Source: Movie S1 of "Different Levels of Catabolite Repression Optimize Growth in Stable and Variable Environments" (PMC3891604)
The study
The authors move Saccharomyces cerevisiae between sugars and use population growth curves and single-cell time-lapse microscopy to study growth and gene expression around the switch. They score a cell's lag phase as the time from transfer until a new bud first appears or an existing bud resumes growth.

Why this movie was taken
It is part of the basic description of single cells after a sudden sugar change. Strain AN148 (S288c background) carries MAL11-YeCitrine, a fluorescent fusion to the maltose transporter (green, YFP channel; reports expression of the transporter), overlaid on brightfield (DIC, grey). Cells were grown in glucose for 6 h, then transferred to maltose medium and trapped between a coverslip and an agar pad. Single field. The caption gives one image every 30 min, but the file has 182 frames and the clock in the last frame reads 20.514 hours, so the interval between frames is unsure. No clock is visible in the first frame. Scale bar 5 µm.

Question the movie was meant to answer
After transfer to maltose, whether and when does each cell bud or grow, and whether and when does its reporter signal change?

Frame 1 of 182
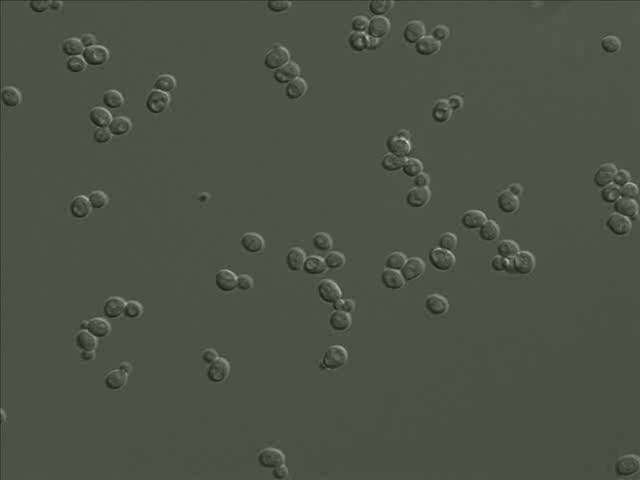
These budding yeast have been taken from glucose, their preferred sugar, and must now live on maltose, a disaccharide they can use only with the right proteins. From other work, a transporter such as Mal11 carries maltose in together with protons, maltase splits it into two glucose molecules, and glycolysis does the rest. Glucose represses these MAL genes, partly through the repressor Mig1, and full induction needs a MAL activator that responds to maltose inside the cell. That makes a bootstrapping problem: a cell with almost no transporter takes in little of the sugar that would induce more, while its glucose-derived energy supply falls. The movie tests how long each cell takes to escape, using budding as the sign of growth and Mal11-YeCitrine as the sign of induction.

No cell stands out from its surroundings, as expected after 6 h of glucose repression, but the tint of this first image is the same in cells and background, so it cannot rule out weak reporter. Many cells carry buds, from tiny knobs to nearly mother-sized daughters, beside a few single unbudded cells, so the glucose culture was dividing asynchronously when it was transferred. Cells therefore enter maltose at different cell-cycle stages. One frame cannot show whether those buds are still growing or have already stalled.

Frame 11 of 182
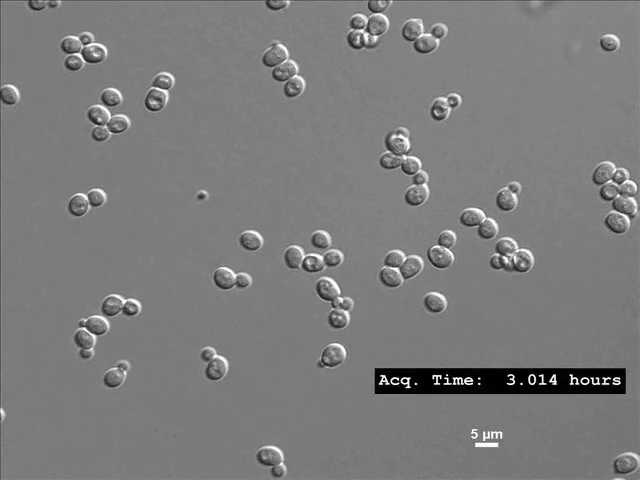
The cells have stalled: between about 2.0 and 3.0 h on the clock, no bud clearly enlarges, no unbudded cell starts a bud, and no Mal11-YeCitrine rises above background. An hour is most of a division cycle for yeast on glucose, so the small buds should have swelled noticeably if growth had continued. Instead, tiny knobs and large daughters alike keep their size, so cells are halted at several cell-cycle stages, not only before budding.

That fits a shortage of usable energy. In other work on the same sugar switch, cellular ATP falls sharply soon after transfer to maltose, at the same time as growth stops (PMC7259953); abrupt glucose loss also quickly cuts translation and disperses the polarised actin that delivers wall and membrane to the bud. The same probably happens here. The cells keep smooth outlines with no sign of lysis, but this cannot tell waiting cells from dying ones.

The clock reads 2.0 h on the same image that opened the movie, so if it counts from transfer, observation began after about 2 h in maltose.

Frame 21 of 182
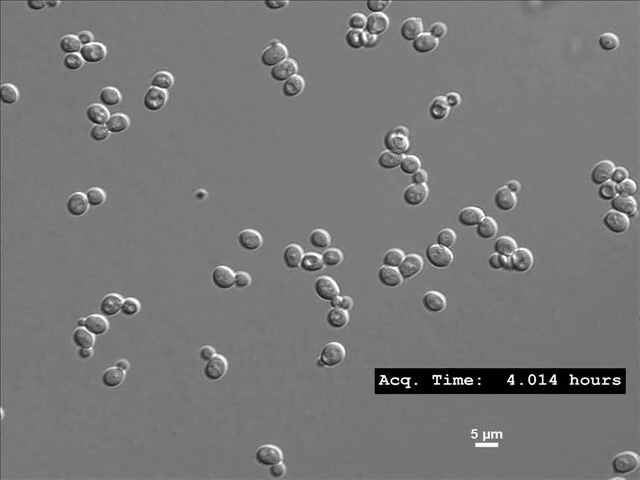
The cells are still arrested, now for about two hours of observation. Between 3.0 and 4.0 h every bud I can follow keeps its size, the single cells start no bud, and no Mal11-YeCitrine rises above background. This long a halt makes a brief handling shock less likely and fits cells that cannot yet extract enough energy from maltose. The missing reporter suggests that the transporter loop has not taken hold, though it cannot say whether glucose repression persists, too little maltose enters to activate the MAL genes, or cells lack the energy to make the protein.

Vacuoles and granules look slightly rearranged in some cells while outlines stay intact. That could be movement of the cell contents, but a small focus shift would look the same, so it does not prove the cells are active.

The clock advances in half-hour steps, each held over several frames, so the caption's 30 min interval holds here.

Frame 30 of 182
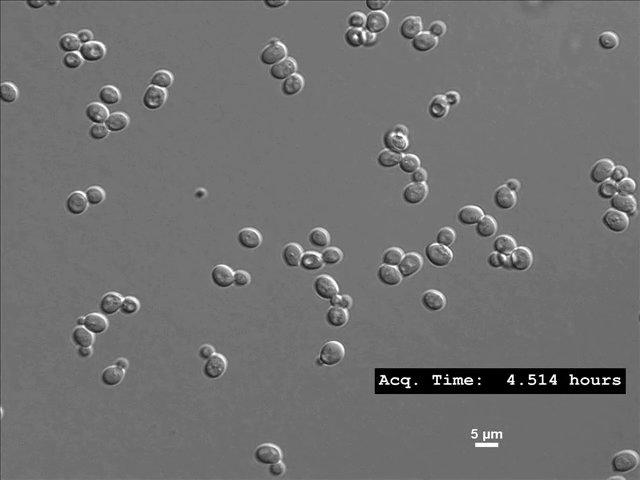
The cells remain arrested at 4.5 h: no bud visibly enlarges, no single cell starts a new one, and no Mal11-YeCitrine rises above background. This interval adds only one new time point, 30 min after the last, so slow growth could be missed, but the same buds have now kept their size for about 2.5 h of observation. If the clock counts from transfer, every cell that will recover has a lag longer than 4.5 h by the study's budding criterion.

No early escapers have appeared, even though the cells entered maltose at different cell-cycle stages. Cell-cycle stage alone has therefore not given any cell a visible head start. The common limit is probably upstream of division, in getting enough maltose in and split to pay for new protein. Low-level MAL induction below detection remains possible, and intact outlines still do not separate waiting cells from dying ones.

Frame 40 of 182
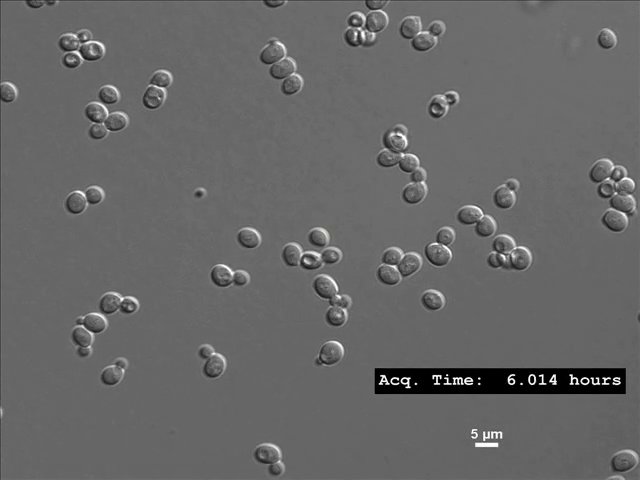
The cells stay arrested through 6.0 h, although one may be starting to induce. Across three more half-hour steps, the tiny knobs and larger buds keep their size and the single cells start no bud. That makes about 4 h of observed arrest, longer than two typical division cycles on glucose, so even slow bud growth should by now have added up to something visible. The cells are therefore close to a full stop, not just growing more slowly on maltose. Mal11-YeCitrine stays at background until the last time point, when a bare trace appears in one unbudded cell at the edge of the central cluster, so faint that it needs confirming.

Granules and vacuoles again change their appearance from one time point to the next inside fixed outlines, in several cells. If this is real movement and not focus drift, those cells still have a fluid interior. In other work, severely energy-starved yeast acidify and their cytoplasm stiffens (PMC4850707), while after this sugar switch most cells restore their ATP within 6 h (PMC7259953). Some cells may therefore be rebuilding a small energy supply from stored carbohydrate or respiration. That remains a guess, because nothing here measures energy.

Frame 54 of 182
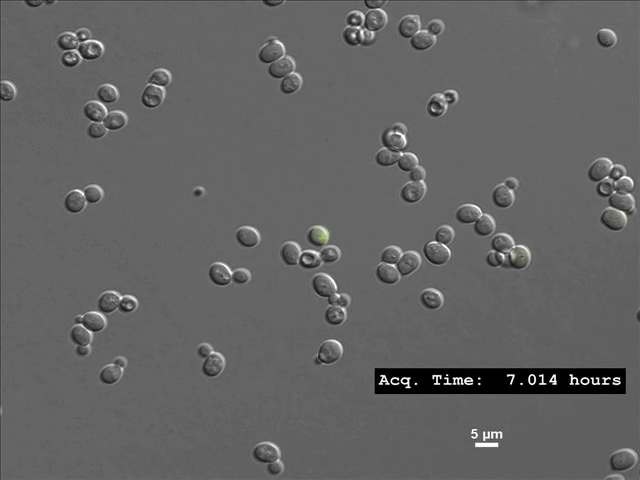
The first cells are escaping the block on MAL expression. The unbudded cell at the edge of the central cluster now accumulates Mal11-YeCitrine: faint at 6.5 h and clearly brighter at 7.0 h, which confirms the trace at 6.0 h. At 7.0 h two larger cells also show a weak signal, one at the lower end of the far-right cluster and one in the right-hand cluster. Because fluorescent proteins need time to fold and mature, transcription probably began earlier still.

These cells can evidently still make protein, so for them the arrest was a reversible wait. The rise fits the transporter loop taking hold, with each added Mal11 admitting more inducing maltose, but the reporter does not measure uptake. Touching neighbours in the same medium stay dark, so the trigger is probably internal. In other work, leftover Mal protein explains little of the spread in lag times, whereas respiratory proteins rise about 4 h before escape (PMC6211830), so differences in switching on respiration are a plausible cause that this movie cannot test. No cell has visibly budded or enlarged, so reporter induction precedes growth here.

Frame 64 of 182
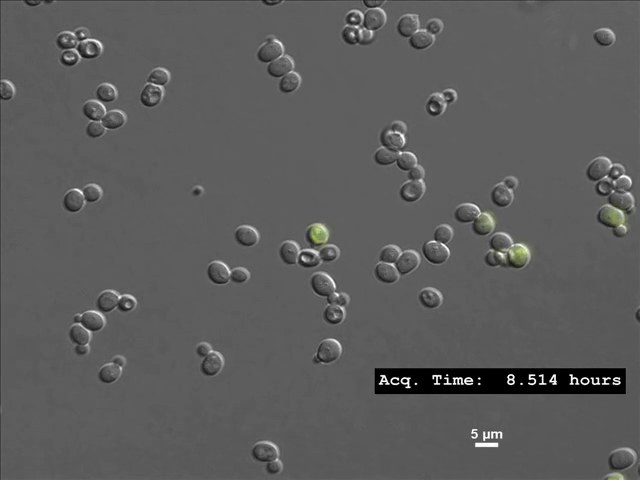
The first cell has turned MAL induction into growth. The large cell at the lower end of the far-right cluster, faint at 7.0 h and clearly Mal11-YeCitrine-positive at 7.5 h, shows a tiny new bud at 8.0 h that is larger by 8.5 h. Its lag by the study's criterion is therefore about 8 h, if the clock counts from transfer, with budding about an hour after its reporter became visible. Maltose is probably now feeding glycolysis well enough to support cell-cycle entry and bud building.

Induction is also spreading, cell by cell: one member of a touching pair and a cell at the lower edge of the field become positive by 8.0 h, while the pair's other cell and most of the field stay dark and arrested. That supports an internal trigger.

The first cell to induce is brighter but still unbudded, so reporter order does not predict budding order. It may still need to rebuild energy or reach the size needed to bud.

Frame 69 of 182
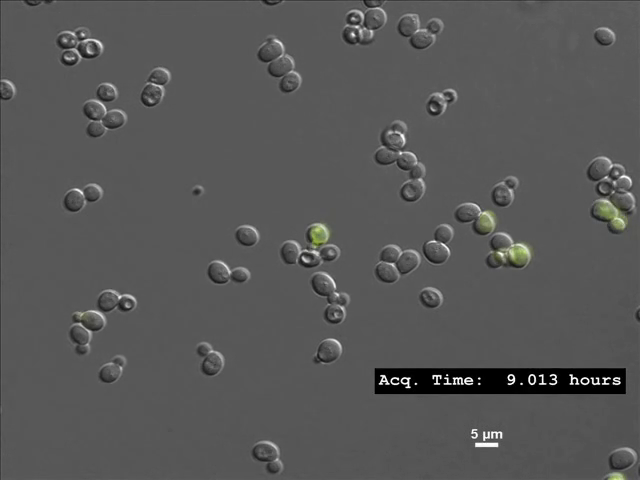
The escaped cell is putting its new sugar supply into its daughter. The bud on the far-right cluster's Mal11-YeCitrine-positive cell is clearly larger at 9.0 h than at 8.5 h and now carries signal itself, while the pair has shifted against its neighbours, probably pushed by growth. In other work, secretory vesicles travel along actin cables into the bud, so newly made transporter probably arrives there with new membrane, equipping the daughter to import maltose. Reporter inside vesicles or vacuoles would look similar here.

A different starting state is now escaping too: in the lower-left cluster, a cell that carried a tiny stalled bud gains a weak signal, strongest at the bud and the adjoining part of the mother. The bud looks slightly larger, so interrupted growth may be resuming from where it stopped, though one time step cannot confirm it. Small cells are inducing as well: one squeezed beside the positive cell of the right-hand cluster is brightening, and the daughter of an unequal pair left of centre shows a first trace while its mother stays dark.

The first cell to induce may have a tiny bud at its lower edge, also uncertain. Most cells remain dark and unchanged.

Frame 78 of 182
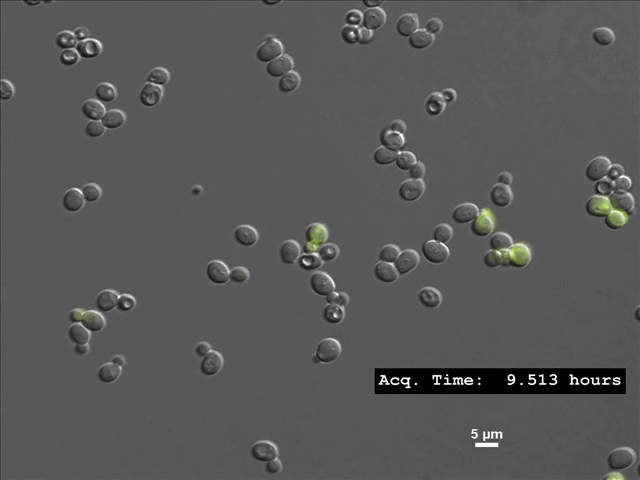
Induction is now becoming growth in several escaped cells, from both starting states. The first cell to induce has a distinct, strongly Mal11-YeCitrine-positive bud at its lower edge. This confirms the tiny bud I suspected at 9.0 h, so the cell budded about 2.5 to 3 h after its signal appeared, against roughly one hour for the far-right cluster's escaper. Becoming able to express the transporter and becoming ready to bud are therefore separately timed, perhaps because energy reserves or size differ.

In the lower-left cluster the stalled bud is now clearly larger, so that daughter has resumed growth without being replaced by a new bud. The positive cell of the touching pair probably has a new bud too, where its signal concentrates at one end.

The far-right cluster's daughter keeps enlarging and brightening. Signal concentrated in buds or near their necks supports polarised delivery, though internal pools remain possible. Most cells stay dark and arrested, so the population is splitting into growers and waiters.

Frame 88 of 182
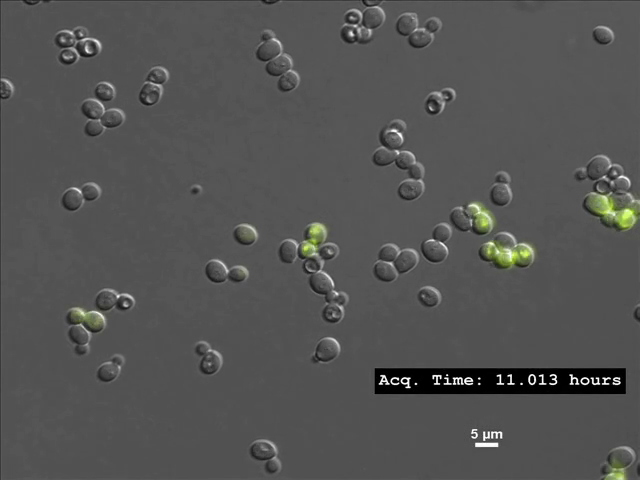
The escaped cells are now growing steadily, and growth is no longer limited to cells with visible reporter. In the far-right cluster, a cell without detectable Mal11-YeCitrine has a new bud at 10.5 h that is larger by 11.0 h. In the upper chain, another dark cell's tiny stalled bud swells clearly over the same hour. So my inference that reporter induction precedes growth does not hold for every cell, and dark does not always mean arrested. In other work, many cells grow slowly before MAL induction after this switch, and even mutants lacking the MAL genes enter that slow phase (PMC6211830). These two cells may be in it, living on respiration or reserves, though Mal11 too weak for the display or another maltose transporter could also serve.

Among positive cells, the touching pair's suspected bud is confirmed, and the lower-left cluster's resumed daughter approaches its mother's size. The first inducer's bud also enlarges as a neighbour is displaced, and the small squeezed cell of the right-hand cluster swells. Fresh weak signal appears at 10.5 h in an isolated unbudded cell, so induction is still starting cell by cell, while the unequal pair's daughter stays faint beside its dark mother. Bright internal patches by 11.0 h suggest transporter in secretory or vacuolar compartments, though focus could contribute.

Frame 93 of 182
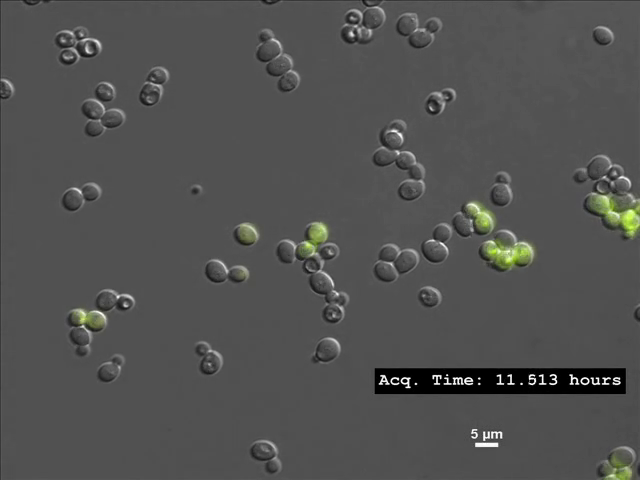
The escaped cells are splitting their maltose-fuelled economy between making transporter and making daughters, and the balance differs between cells. In this single half-hour step to 11.5 h, the isolated unbudded cell becomes clearly brighter in Mal11-YeCitrine, still with no bud, so it is inducing ahead of visible growth. The small daughter of the unequal pair, faint since about 9.0 h, also brightens while its mother stays dark. They may already be separate cells that still touch, each inducing on its own; a mother sending nearly all her new transporter into an attached bud could look similar, but then the bud should be growing, and it is not.

Growth continues elsewhere. The first inducer's bud enlarges, and a positive cell in the far-right cluster gains a tiny labelled projection, probably a new bud. The dark cell there keeps enlarging its own bud without detectable reporter, which supports growth with little or no visible Mal11.

Some bright internal patches now look more diffuse, perhaps as transporter redistributes, though focus could do this. Most dark cells remain arrested.

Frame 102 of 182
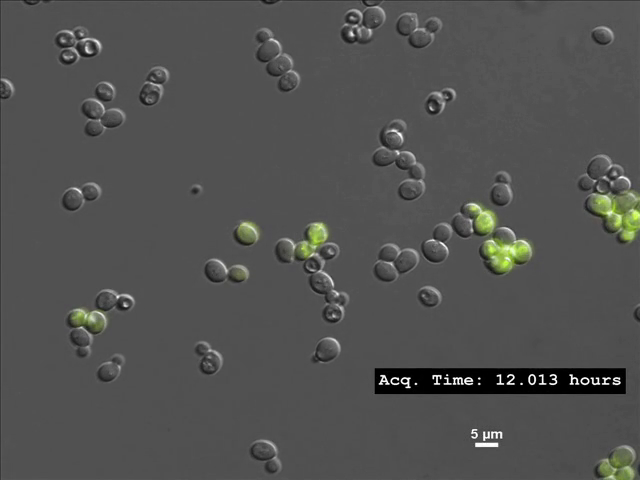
The escaped lineages keep turning maltose into cell mass, while most other cells still wait. By 12.0 h the right-hand cluster's Mal11-YeCitrine-positive group has a clearly larger lower member and has rearranged. In the far-right cluster the tiny labelled projection has swollen, confirming it as a bud. A dark cell's bud there has shifted toward its neighbours with little clear enlargement, probably pushed by growth around it. In the upper chain the other dark grower's resumed bud is still enlarging without visible reporter.

Induction also rises in cells beside already positive ones: a faint far-right cell becomes clearer, as does a cell in the lower-right group. These may be relatives that inherited similar MAL protein levels, but their ancestry is not visible here.

The isolated cell remains unbudded about 1.5 h after its reporter appeared, so induction alone still does not trigger budding. Distinct internal patches are visible again in several positive cells, so the diffuse look at 11.5 h was probably focus, not transporter redistribution.

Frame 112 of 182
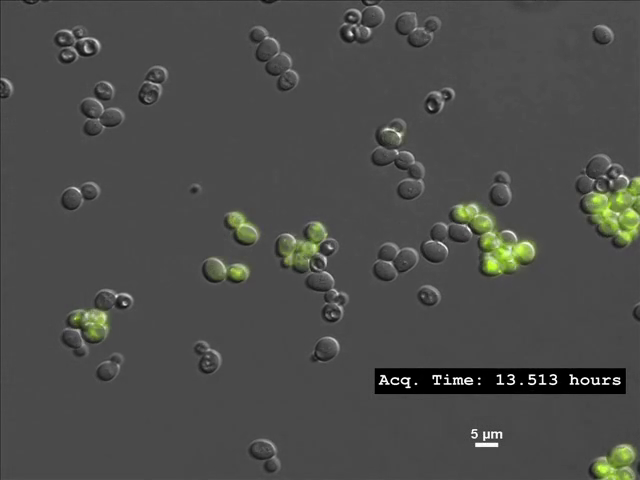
The isolated inducer has now committed to division. Its first bud appears by 12.5 h, about 2 h after its Mal11-YeCitrine became visible, and by 13.5 h that labelled bud is well over half its mother's diameter. Induction without budding was therefore a delay, and growth was fast once it began, which fits a cell that now has enough maltose-derived energy.

Late inducers keep arriving. The mother of the unequal pair, dark at 12.0 h, is faint at 13.0 h and clearly positive at 13.5 h, about 4 h after her daughter's first trace. This strengthens the view that they are separate cells, each starting MAL expression on its own. A long-dark neighbour of the first inducer is faint by 12.5 h and clear by 13.5 h, so darkness at 11.5 h did not mean permanent failure.

Established lineages are adding daughters, crowding the central, right-hand and lower-left clusters. One cell in the upper central group gains a pale signal from 13.0 h, either weak reporter or the altered optics and autofluorescence of a failing cell. Most other dark cells remain arrested.

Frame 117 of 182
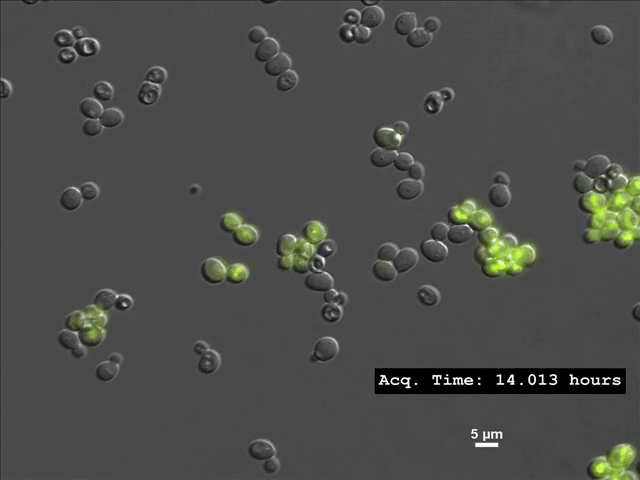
The escaped lineages keep compounding their advantage, because each new daughter starts with transporter already made. In the single half-hour step to 14.0 h, the right-hand cluster spreads and rearranges as small Mal11-YeCitrine-positive cells enlarge at its edge. A small positive cell beside the first inducer also swells, and the isolated inducer's bud fills out further, with signal across both cells.

Growth without visible reporter goes further than a single bud: the same dark far-right cell that budded at 10.5 h now carries a distinct second bud, only a knob at 13.5 h, and is still dark. She has completed a whole budding cycle with no detectable Mal11, at roughly 3 h per bud. Her first daughter shows a faint first signal, so the lineage may be moving from slow growth into induction. Respiration, reserves, Mal11 below detection or sugar released by growing neighbours could have fed her.

The pale cell in the upper central group changes shape and its small partner shifts outward, while bright contrast concentrates between them. This could be late growth or a failing cell, so its fate remains open. The unequal pair stays positive with no clear new bud, and most dark cells elsewhere remain arrested.

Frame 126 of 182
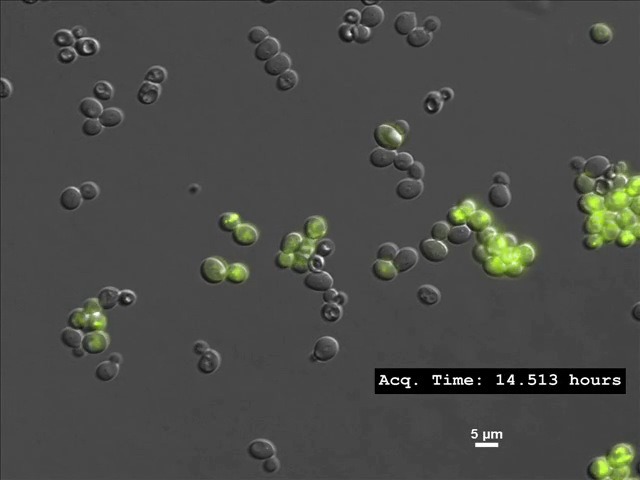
Cells are still leaving the block after more than 14 h, so the long wait has not removed the ability to induce in every dark cell. Several gain Mal11-YeCitrine by 14.5 h without budding: an unbudded cell alone at the upper right, one member of the dark trio left of the right-hand cluster, whose two touching partners stay dark, and, more faintly, the oval cell and its small partner between that trio and the right-hand cluster. The isolated cell matters because it has no growing neighbour, so close contact with escapers is not needed to start induction. This fits rare internal switching into the transporter loop, though diffusing signals are not excluded.

Growing lineages still add mass: the lower-left cluster spreads and pushes its dark neighbours outward. In the far-right group the dark mother's second bud enlarges, and her first daughter is now clearly positive while she stays dark, so the younger cell is inducing first.

The pale upper-central cell now shows more definite signal, which favours late induction, but autofluorescence in a failing cell remains possible. Most dark cells stay arrested.

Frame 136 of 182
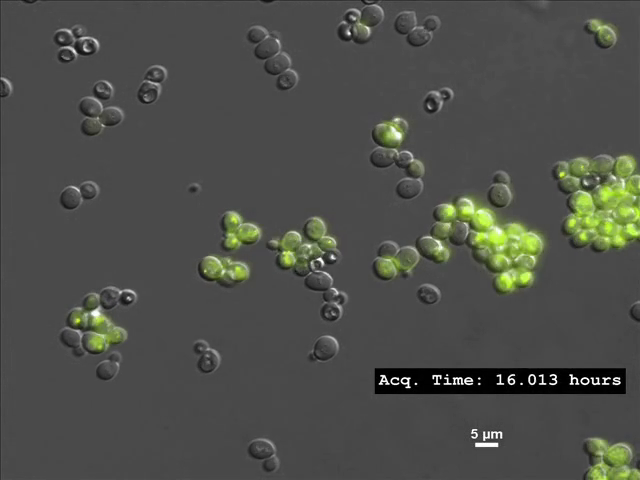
Induction is turning into division in late escapers, and new cells are still joining them. The isolated upper-right cell has a bud by 15.5 h, about an hour after its Mal11-YeCitrine appeared, and the bud is larger and labelled at 16.0 h. A long wait therefore need not slow the later steps. The unequal pair finally gains a third cell by 15.5 h, while the earlier isolated inducer's lineage adds another daughter.

In the trio, a second member becomes positive and the third stays dark. The oval cell beside the right-hand cluster brightens and has a labelled bud at 16.0 h, and the budded cell just above that cluster gains a weak signal from 15.0 h.

The far-right mother that budded twice while dark becomes positive at 15.5 h, after her daughters, 5 h after her first bud. A similar history is unfolding in the upper chain, where the cell that regrew its stalled bud starts a second one at 16.0 h, still dark. Slow growth ahead of MAL induction explains both. The pale upper-central cell brightens further, making late induction more likely than autofluorescence.

Faint signal also appears in members of the top-edge group, the upper-central chain and the upper-left trio, yet many cells remain dark and arrested. In the lower-left lineage, the daughter that had resumed growth first now holds much of its signal in one bright spot and has not budded.

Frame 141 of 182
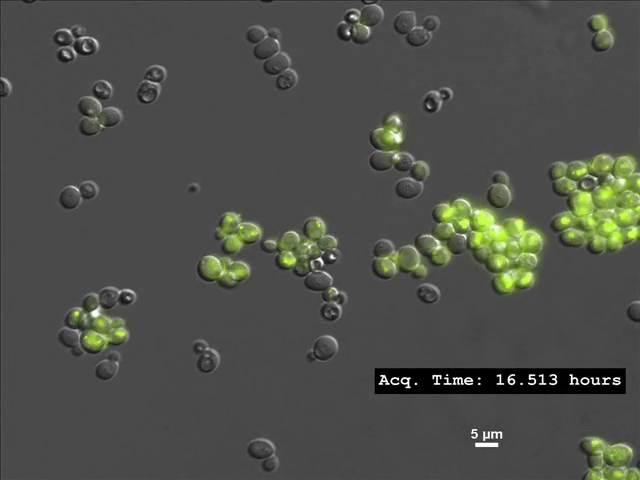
The late escapers are growing quickly once they start, so a wait of 14 h or more has not visibly damaged their ability to divide. In the half-hour to 16.5 h, the isolated upper-right cell's bud grows from a small daughter to nearly its mother's diameter. In the trio beside the right-hand cluster, the second member to induce carries a clearly larger, now labelled bud at a site that was only a faint knob before, while the third member stays dark. The oval cell there also enlarges its bud.

Induction still spreads cell by cell: the far-right mother that had budded twice while dark is now strongly Mal11-YeCitrine-positive, all three lower members of the upper-left group are weakly positive, and a small cell in the chain below the central cluster gains its first distinct signal.

Growth without reporter continues: the upper chain's second bud enlarges, and in the lower-central pair a tiny bud stalled since the start begins to swell, both dark. The pale upper-central cell's small partner extends outward and is now labelled, with signal concentrated where the two meet. This fits late growth better than cell failure. Many other dark cells show no budding.

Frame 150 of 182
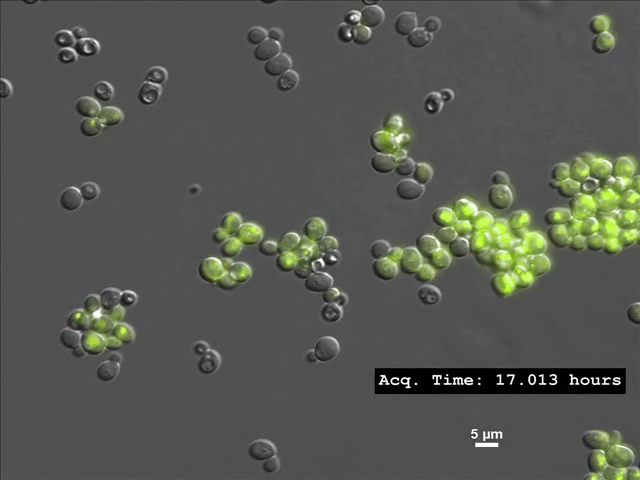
MAL induction is strengthening in cells that have waited about 16 h, while earlier escapers keep dividing. In the upper-left trio, weak signal becomes distinct Mal11-YeCitrine in two members and clearer in the third, so that group was waiting and not permanently shut off. A cell at the right edge of the field gains its first weak signal. The budded cell just above the right-hand cluster, faint since 15.0 h, brightens; its older bud shows no clear enlargement, so induction again runs well ahead of growth there.

The reverse order holds in the lower-central pair: its long-stalled bud is now clearly larger with no detectable reporter in bud or mother, and the upper chain's second bud also keeps growing dark. Cells can therefore reach budding by two routes, induction first or slow growth first.

The pale upper-central cell now looks evenly labelled, with small labelled cells beside and below it. This settles the earlier doubt in favour of late induction and growth. In the trio left of the right-hand cluster, a labelled bud enlarges and a small labelled cell, probably another bud, appears between the positive and dark members.

New small cells also appear at the far-right group's edge and in the lower-right group. Several scattered groups remain dark with unchanged buds, possibly from low energy or lost viability, which this movie cannot separate.

